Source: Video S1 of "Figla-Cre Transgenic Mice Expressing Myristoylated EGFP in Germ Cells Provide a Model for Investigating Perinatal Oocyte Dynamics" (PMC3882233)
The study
The authors made mice whose germ cells and somatic cells have different colours, and film newborn ovaries in organ culture to follow oocytes and their neighbours around the time primordial follicles form.

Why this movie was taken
It records the first day of culture of an ovary captioned as normal, from a Figla-EGFP/Cre; mTomato/mEGFP mouse. Green is EGFP in germ cells (cytoplasm and, more brightly, plasma membrane); red is membrane-bound Tomato in somatic cells. Single panel, whole ovary, no drug stated. Confocal Z projections (20X objective, 9-11 planes 10 µm apart), 37 °C, 5% CO2. The printed clock runs from 0 to 1630 min, about 10 min per frame. Scale bar 50 µm.

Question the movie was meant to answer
How do the germ cells and the somatic cells around them behave during the first day in culture?

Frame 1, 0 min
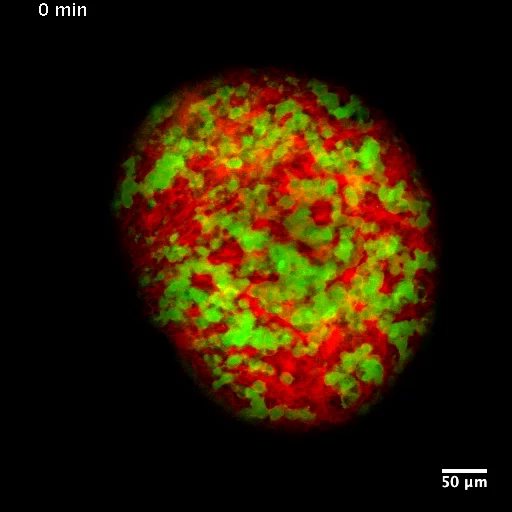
The newborn mouse ovary is at the stage when its oocytes should move from shared clusters into individual follicles, but this ovary almost certainly lacks the factor they need to do so. Germ cells arise as cysts of sister cells packed into nests. From other work, around birth pregranulosa cells push between the oocytes, the nests break apart, many oocytes die, and each survivor ends up in a flat somatic shell, a primordial follicle. Without FIGLA, an oocyte transcription factor, embryonic gonads develop normally, but primordial follicles do not form and germ cells are lost within days [PMC1906760]. Although this file is captioned as normal, the same ovary appears in the paper's Video S4, captioned Figla null. Here the Figla promoter drives EGFP and Cre in germ cells, and Cre permanently switches their membrane label from Tomato to EGFP, so somatic cells alone should keep making Tomato. The movie therefore probably shows what becomes of oocytes that cannot build follicles.

At the start most oocytes are still grouped: rounded EGFP cells, roughly 10-15 µm across, lie pressed together in irregular clumps and short chains throughout the ovary. Tomato-positive somatic cells fill the spaces as islands and thin strands, one running between two large nests, probably a partition already in place. A few oocytes near the ovary's edge look solitary. Because depths are projected together, overlapping signals cannot prove contact, and a complete somatic shell around any oocyte cannot be confirmed.

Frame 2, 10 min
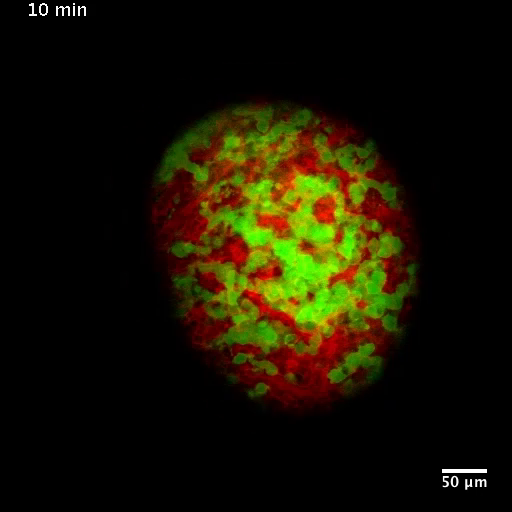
The nests have not visibly opened in these ten minutes: in the central ovary, oocytes and somatic cells keep the same neighbours. The Tomato-positive island ringed by oocytes is still enclosed, other somatic islands keep their places among the clumps, and the somatic strand beside the large nest still runs along it, which supports its being an existing partition.

The ovary's outline is about 65 µm narrower and 60 µm shorter, and several oocyte groups at its margin are gone or no longer recognisable. Tissue blocks inside have moved only about 4-7 µm, much less than the edge, so uniform contraction does not explain this. Probably the fresh explant is settling or rounding up and the stack now samples a different depth, so the missing oocytes are not evidence of death. The same shift could explain the stronger EGFP in the central nests, since a rise in Figla promoter activity confined to the centre is unlikely this quickly.

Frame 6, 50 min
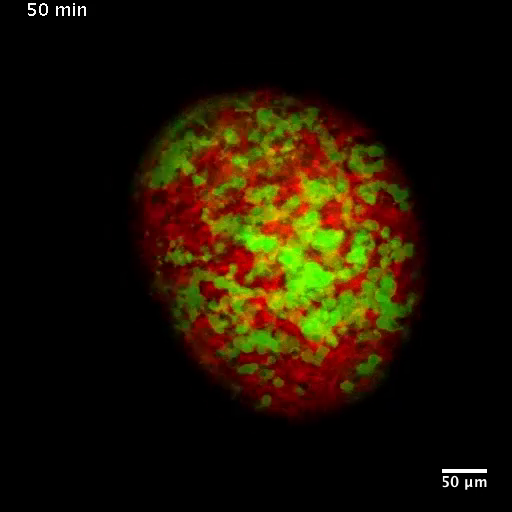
The oocytes and somatic cells still hold largely the same arrangement, so nest breakdown has not clearly begun after 50 minutes. In the central ovary the brightest EGFP-positive clumps keep their relative positions, and the Tomato-positive island beside them persists. More somatic signal now shows between neighbouring clumps, and the strand along the large nest looks shorter and broken. Pregranulosa cells could be moving in, but these changes accompany a renewed shift in the whole ovary, so a different sampled depth is the safer reading.

The ovary's outline narrowed slightly further, then widened again by about 25-30 µm relative to 10 minutes. This reversal weakens my suggestion of rounding up and favours drift or settling of the explant.

Near one margin, a compact oocyte group now appears as small EGFP-positive bodies. These may be fragments of a dying oocyte, but one frame cannot separate death from a change of plane.

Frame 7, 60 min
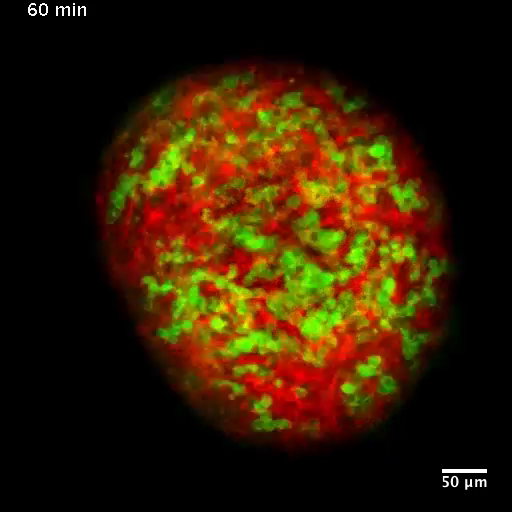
The oocytes and their somatic neighbours have not rearranged in these ten minutes; more of the same ovary has come into view. The outline is about 75 µm wider and 65 µm taller, yet the central nests, the oblique Tomato-positive strip beside one of them and the small solitary oocytes toward one end all keep their spacing to within a few micrometres. Growth or swelling would have spread these landmarks apart, and cells could not grow that much so quickly.

The stack probably now samples a deeper, broader level of the dome-shaped explant. That would add oocyte groups around the margin and dim the central nests, reversing the change at 10 minutes and supporting its depth explanation over lower Figla promoter activity. Dark centres in a few EGFP-positive cells are probably nuclei.

The small-bodied group near the margin persists but has not clearly fragmented further, so oocyte death there remains unproven.

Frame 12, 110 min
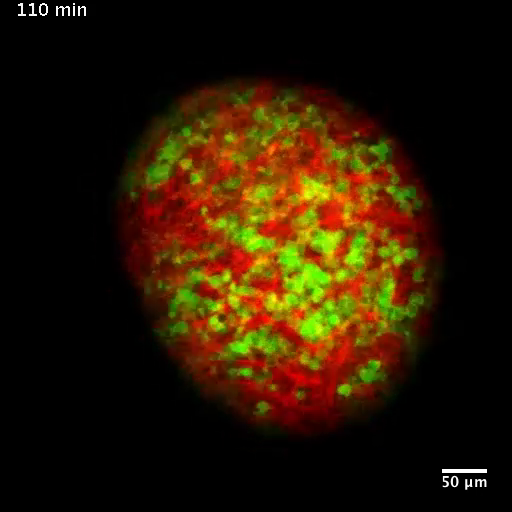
The oocytes in the central nests still keep their places after almost two hours, so the nests have not measurably dispersed. The large clumps, the Tomato-positive strip beside one of them and the solitary oocytes toward one end stay within roughly 5 µm of their earlier positions. Adhesion between oocytes and the surrounding somatic cells probably still holds this packing.

Oocyte groups around the margin fade gradually, then several vanish in the last ten minutes. The somatic edge recedes with them, leaving the ovary's outline about 35-40 µm narrower and shorter, half of that in the last ten minutes, while central EGFP brightens. Selective oocyte death would not remove the somatic rim too, so the stack has probably moved back toward a shallower level of the dome.

Several remaining oocytes now stand out as round cells within formerly smooth clumps. They could be loosening or rounding up, but the new depth could equally reveal existing boundaries; no pregranulosa cell can be followed moving between them.

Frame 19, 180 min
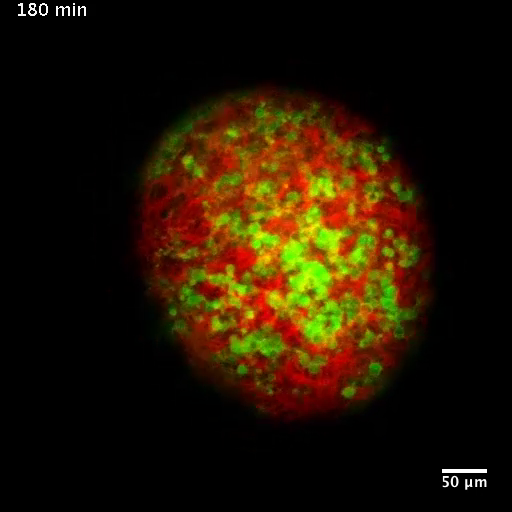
The oocytes in the central nests remain packed after three hours, so nest breakdown is still not measurable. The large nest, the Tomato-positive strip beside its neighbour and a somatic island nearby keep their positions to within roughly 5 µm, which argues against contraction of the whole tissue.

A marginal oocyte group fades steadily over about 50 minutes, as the adjacent somatic edge recedes about 20 µm. A pair of oocytes just inside it barely moves, so continued slow drift in sampled depth is likelier than a local wave of death. Near one end of the ovary, a small oocyte cluster is reduced to about one round cell; death is possible there, but no fragmentation is evident.

More oocytes now appear as separate round cells, some with dark centres that are probably nuclei. Dark, Tomato-bordered spaces also emerge in the somatic tissue at one side, perhaps vessels or unlabelled cells. No somatic cell can be followed invading a nest.

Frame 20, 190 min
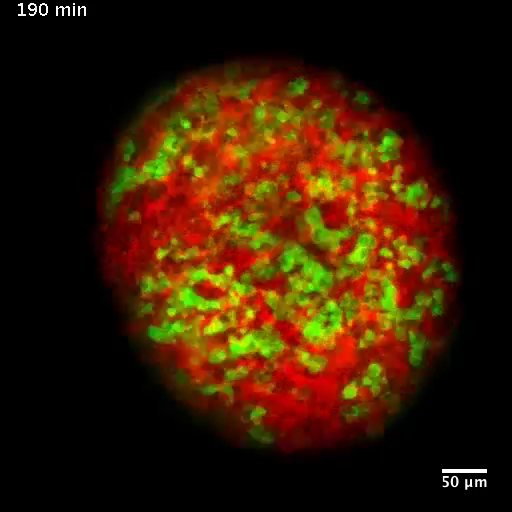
The oocytes have not regrouped in these ten minutes; a deeper, broader level of the same ovary has probably come back into view, as at 60 minutes. The outline is about 70 µm wider and 65 µm taller, yet the ringed somatic island, the large nest with a dark hollow and the Tomato-positive strip beside it hold their places within a few micrometres, which rules out growth or spreading.

Oocyte groups reappear around the margin, and the small cluster I saw reduced to about one cell is again several cells, so its possible death now looks like a depth effect. The dark spaces in the somatic tissue at one side are no longer evident, so they too belong to a particular level.

Centrally, the oocytes now form elongated, cord-like nests with a darker cleft between two of them. Somatic cells could hardly open such a cleft this quickly; more likely it is an existing partition at this depth. Nest breakdown remains undetected.

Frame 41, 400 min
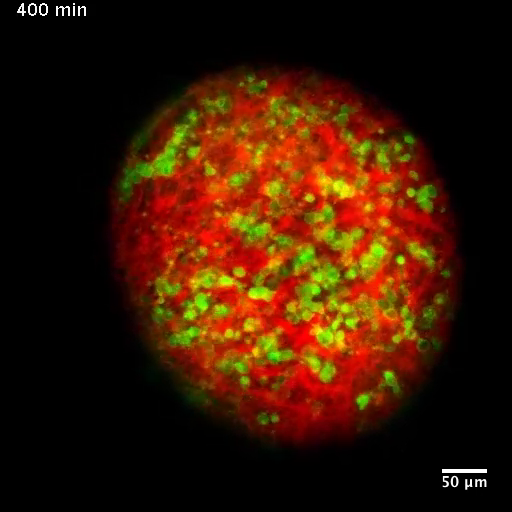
The central nests are now loosening into smaller groups and single oocytes, the first change that looks like real nest break-up. It develops gradually over three hours, unlike the earlier abrupt changes in depth. The elongated central nest persists until about 300 min, then splits into shorter pieces. The lower of the two nests with a dark hollow opens into separate round oocytes by 360-400 min, while the larger one above it stays compact. The ring of oocytes around the somatic island breaks up. EGFP-positive tissue still covers about 36% of the central ovary, against 39% at 190 min, and the number of distinguishable bodies hardly changes, so this is mostly loosening rather than wholesale loss.

Oocytes are probably losing adhesion to their sisters and rounding up. In a normal ovary pregranulosa cells would then enclose them; here, with FIGLA probably absent, separation need not lead to a follicle, and the Tomato-positive tissue between the groups may simply fill gaps. The frames do not show which partner acts first. The whole tissue slides together by about 15 µm as the outline narrows about 12 µm, so slow rolling accounts for some losses at the margin.

Break-up is uneven: a cord of oocytes near one margin remains tightly packed. Complete somatic shells still cannot be confirmed.

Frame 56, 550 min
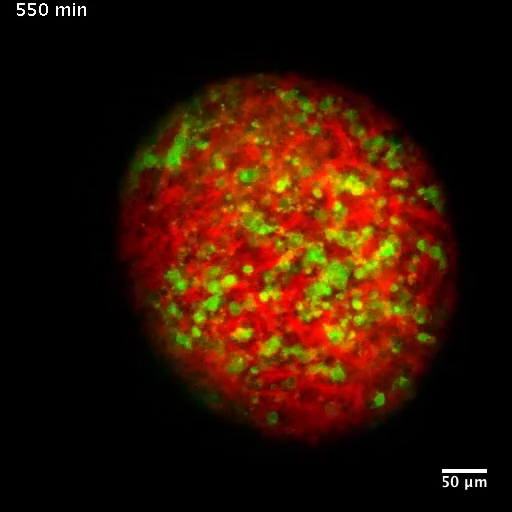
Oocyte material thins out in the central ovary over these 150 minutes while the remaining nests barely open. EGFP-positive tissue falls from about 36% to 31% of the central area, as the clusters shrink around their edges. The lower nest that had opened into several round oocytes dwindles to one bright body and scattered specks, which looks more like loss of its cells than their dispersal. The larger central nest above it keeps a compact, smooth core.

The central groups shift together by about 10-12 µm, so the whole explant is probably drifting or rolling rather than its oocytes migrating. One compact, elongated group does resolve gradually into two smaller round oocytes, which could be continuing separation or a slightly different depth. The marginal cord dims and shortens as the nearby edge recedes about 10 µm, so its breakdown is not established.

EGFP-positive specks too small to be whole oocytes lie among the central somatic cells. They may be remnants of dead oocytes: other live imaging of mouse ovaries shows doomed oocytes breaking into small membrane-bound vesicles [PMC12796176], though no single oocyte can be followed fragmenting here. Somatic invasion of a nest still cannot be followed.

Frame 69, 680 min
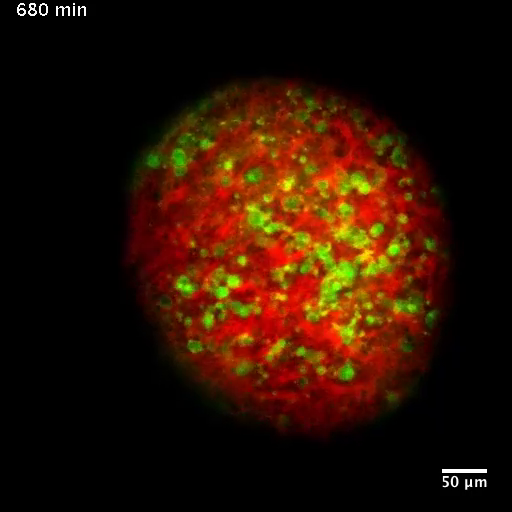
Nest breakdown appears to continue unevenly, and the clearest candidate is the marginal cord. This group of oocytes is compact at 550 min, loosens between about 590 and 640 min, and is now a few round oocytes separated by gaps. Loss of adhesion between sister oocytes would produce this, but some of its cells are gone and the nearby edge has receded roughly 10 µm, so a changed depth or oocyte death could contribute.

Most other oocytes shift together by about 10 µm, while those at the margin they approach dim. That supports the explant rolling over migration. The large central nest does not open; its two clumps look more connected than before.

More oocytes now show an EGFP-rich rim around a dark centre, probably cytoplasm and membrane around the nucleus. One small body with both EGFP and Tomato signal looks compact and bright near 590 min, then fades by 680 min. It could be a dying oocyte, but movement out of the sampled depth is equally possible.

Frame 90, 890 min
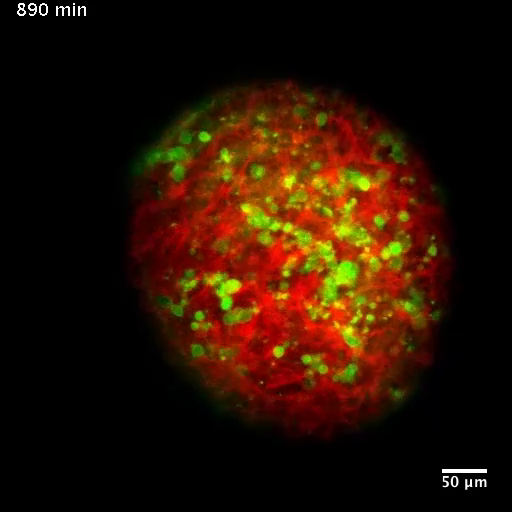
The oocytes are now being lost one by one while the ovary as a whole barely changes: its outline holds to within a few micrometres and its nests shift by only 2-4 µm, so changing depth explains much less than before. In the central ovary the distinguishable EGFP-positive bodies fall from about 80 to 66. One solitary oocyte is bright until 800 min, dims and shrinks to a speck by 820-830, and is gone by about 890, with its neighbours still in place. The sharper, probably thinner series of this same ovary (Video S4) shows the same loss, which argues against a change of level; there a marked mobile somatic cell reaches the spot only at 840-860 min, after the oocyte has faded. That order fits death first and clearance afterwards.

Nearby, one oocyte-sized body gives way after about 750 min to a cluster of bodies 6-8 µm across, consistent with fragmentation. In one small group, neighbouring round oocytes press into a single elongated mass by 860 min, then show as an oval body and a round one; cell movement or squeezing by neighbours could do this, and fusion is not shown.

EGFP brightens throughout by about 10% in one step at 730 min, probably a changed setting, so the clearer small bodies beside the large nest need not be new. The large nest stays compact.

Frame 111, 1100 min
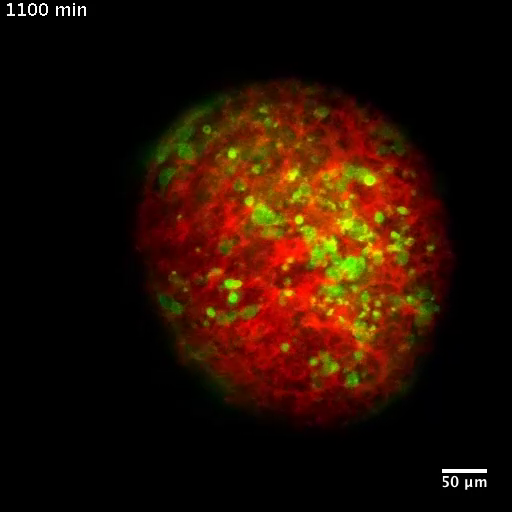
The central nests are now dividing as oocytes continue to be lost from them. The large nest that stayed compact until 890 min gradually separates from its lower oocytes, with mainly Tomato-positive tissue between. A neighbouring cord also breaks up, leaving a compact clump, a gap and one round oocyte. In the small group that had pressed together, an oval body and a round one now stand apart, so that contact was reversible and not evidence of fusion. Weakening adhesion between sister oocytes would open such gaps, but so would the death of the cells that linked the pieces, which is at least as likely if FIGLA is missing; no somatic cell can be followed wedging between them.

Toward one side, a bright oocyte-sized body gives way after about 960 min to several smaller EGFP-positive bodies. The same break-up appears in the thinner series of this ovary (Video S4), so it is a real fragmentation rather than a change of level, and it is consistent with apoptosis. A solitary oocyte keeps its size until about 1030 min, then shrinks from roughly 12 to 8 µm, leaving a small ring of EGFP. One side of the ovary's edge recedes 10-15 µm as nearby oocytes fade, so changing depth may contribute to losses there.

In the thinner series, a marked mobile somatic cell settles beside another shrunken oocyte from about 1050 min. That oocyte is still intact at 1100.

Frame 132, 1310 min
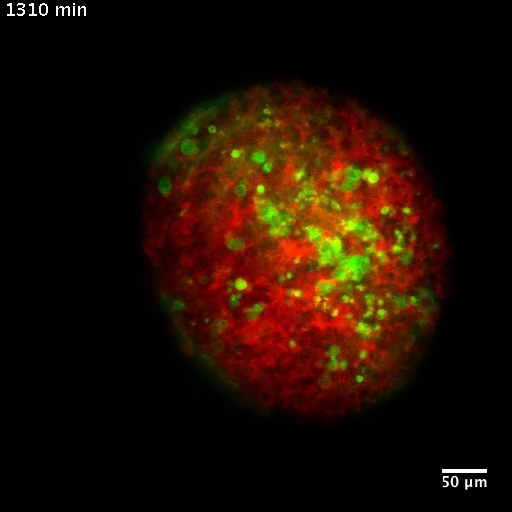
Oocyte loss is now clearer than further nest opening, and somatic cells probably clear what dies. In the small group, the oval body resolves into two by 1170 min, then only one round, bright body remains by 1280 min, while the oocyte below it dims and breaks into small pieces after 1170 min. Nearby, one oocyte flattens at 1200 min and is gone by 1240, leaving a Tomato-rich patch. In the thinner series of this ovary (Video S4), a marked mobile somatic cell stays against that oocyte until it disappears, so uptake is likely, though no EGFP can be traced inside the cell.

A solitary body near the central nests keeps its full brightness until 1160 min and has lost most of it by 1170, while its neighbours stay. So sudden an end suggests membrane rupture or abrupt removal rather than slow fading, although a jump out of the sampled depth cannot be excluded for this one.

The oocytes that separated below the large nest dwindle to about one, but the nest itself stays compact. Beside another clump, a round cell moves roughly 8 µm away and detaches. Some separate oocytes, about 12-17 µm across, increasingly show a thin EGFP rim, as expected of membrane EGFP in intact cells; these are probably still alive. The distinguishable bodies in the central ovary fall from about 61 to 49. The outline shrinks by about 15 µm and new oocytes appear, so depth still contributes.

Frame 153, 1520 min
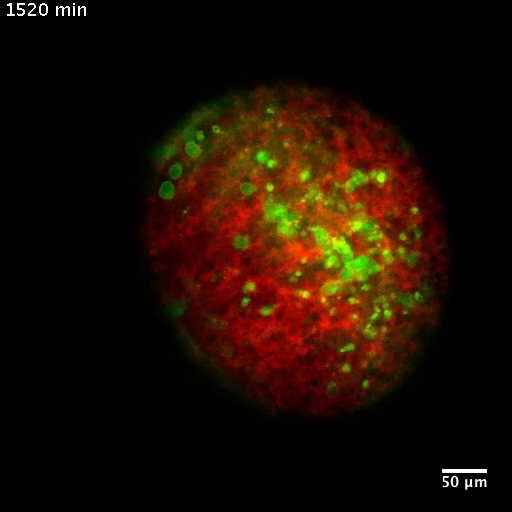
Oocyte death is now the best-resolved event, and for one cell a mobile somatic cell is implicated. The round, bright body that outlasted its group stays intact until 1450 min, deforms at 1460 and collapses by 1480 into a small, irregular remnant, although nearby bodies remain. In the thinner series of this ovary (Video S4), a marked mobile somatic cell travels toward this body, lies against it from about 1400 to 1480 min as it collapses, and has moved off by 1500. Phagocytic attack on an already dying oocyte would explain both, so compact brightness here probably marks a dying cell; whether contact caused the collapse is not shown.

Another small, bright body loses its signal between 1460 and 1470 min in both series while the oocyte pair beside it persists. Elsewhere, a group with clear membrane outlines shrinks gradually to an irregular mass after about 1380 min, and a chain near the lower edge dwindles to two compact bodies.

Several separate oocytes, up to about 17 µm across, instead remain smooth and show clearer EGFP rims, consistent with survival. Their growing number near one edge probably reflects rolling, because most central groups shift together by about 6-11 µm while the ovary's outline hardly changes. The large nest stays compact, and complete somatic shells remain unconfirmed.

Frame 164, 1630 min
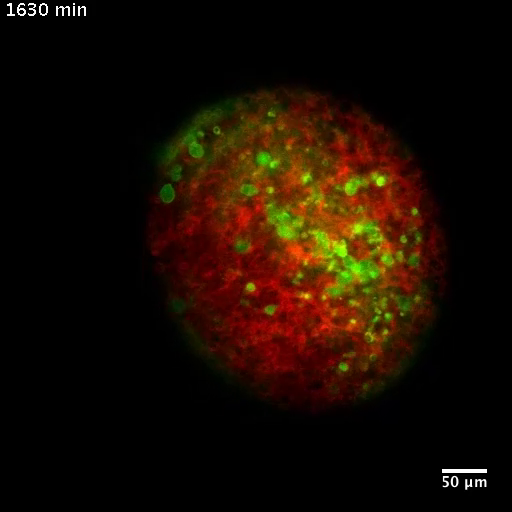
Oocytes and their remnants are still being cleared among persisting neighbours, while the central nests only loosen. Below the collapsed remnant, the small body left by the oocyte that had broken up earlier fades, mostly between 1540 and 1590 min, and leaves a faint trace; the remnant above it and the cell beside it stay in place and become rounder. Such selective loss fits clearance of debris better than drift. One rimmed oocyte at the margin shrinks between two persisting neighbours to two small, dim bodies, and it shrinks in the thinner series (Video S4) as well, so a clear EGFP rim does not guarantee survival, as I implied. Two bodies near the lower edge also fade, but that edge recedes about 10 µm, so depth may explain them.

The large nest keeps its position but now looks more nodular, with round cells distinguishable inside it, and the thinner series resolves individual oocytes there. An elongated clump nearby resolves into a round oocyte and a smaller body. Sister oocytes are probably losing adhesion.

After 27 hours, about half as many EGFP-positive bodies can be distinguished in the central ovary as at the start, and the somatic network remains continuous around them. No EGFP-positive cell was seen leaving the ovary. Neither somatic invasion of a nest nor a complete follicle shell has been resolved, as expected if FIGLA is absent.

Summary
Newborn mouse oocytes must leave shared nests and acquire individual somatic shells. In the absence of FIGLA primordial follicles do not form and germ cells are lost within days [PMC1906760], and this ovary almost certainly lacks it: although captioned as normal, it is the same ovary as in Video S4, captioned Figla null. EGFP-positive oocytes begin in large clumps separated by Tomato-positive somatic tissue (0 min). Their central arrangement holds for about three hours, while abrupt changes around the margin mostly reflect changing depth. Between about 300 and 400 min, some clumps loosen into smaller groups and round oocytes, probably as sister oocytes lose adhesion. The clusters then thin: EGFP-positive tissue falls from about 39% of the central area at 190 min to 29% at 680 min. From about 750 min individual oocytes fragment, shrink or disappear beside persisting neighbours, and the distinguishable bodies there halve, from about 80 to 42 by 1630 min. Drift and rolling affect the exact count, but several losses recur in the thinner Video S4 series. The large central nest partly divides by 1100 min and is still clustered at the end.

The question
The movie answers for an ovary that is probably Figla null, not for a normal one. Its oocytes mostly keep their places and are lost within the ovary; I saw no sustained oocyte migration and none leaving the surface. Losses can be sudden: one body goes between 1160 and 1170 min, another between 1460 and 1470, and a third collapses between 1450 and 1480. Tomato-positive tissue occupies more of the space, but in this projection no somatic cell can be followed invading a nest or completing a shell. The thinner series adds a somatic partner: marked mobile cells reach one oocyte after it has faded (about 840-860 min), lie against another until it disappears (about 1050-1210), and lie against a third as it collapses (about 1400-1480). They probably clear dying oocytes; whether they kill any is not shown. For contrast, the ovary in Video S3 stays densely packed over 680 min, with many oocytes becoming separate, rimmed cells. It carries the square that the caption of Video S1 describes, so the captions of S1 and S3 are probably exchanged. Projection, drift, and possible culture or light stress still limit the rates.

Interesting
1. A mobile somatic cell lies against a compact, bright oocyte from about 1400 min, and the oocyte collapses at 1460-1480; in Video S4 this cell's marker moves about 110 µm in 380 min. It could be a macrophage or another phagocyte attracted to a dying cell. Confidence is high in the meeting, low in cause. A live macrophage label, a caspase or annexin V reporter, and macrophage depletion would test it.

2. Oocyte disappearance is regionally uneven. By 1630 min one side is almost entirely Tomato-positive, while clusters persist centrally and toward the opposite side, and the thinner series shows the same pattern. Local survival signals, unequal culture stress or rolling could explain this. Confidence in a real survival difference is moderate. Whole-ovary light-sheet imaging with fixed landmarks, then counting oocytes in cleared tissue, would test it.

3. Tomato signal outlines dark, rounded spaces at 1100 min, in areas where EGFP has become sparse. These may be vacated oocyte sites, vessels, unlabelled cells or somatic cell bodies outlined by membrane Tomato. Confidence is moderate that the spaces exist, low about their identity. Single optical sections with DDX4, laminin, endothelial and nuclear staining would distinguish them.

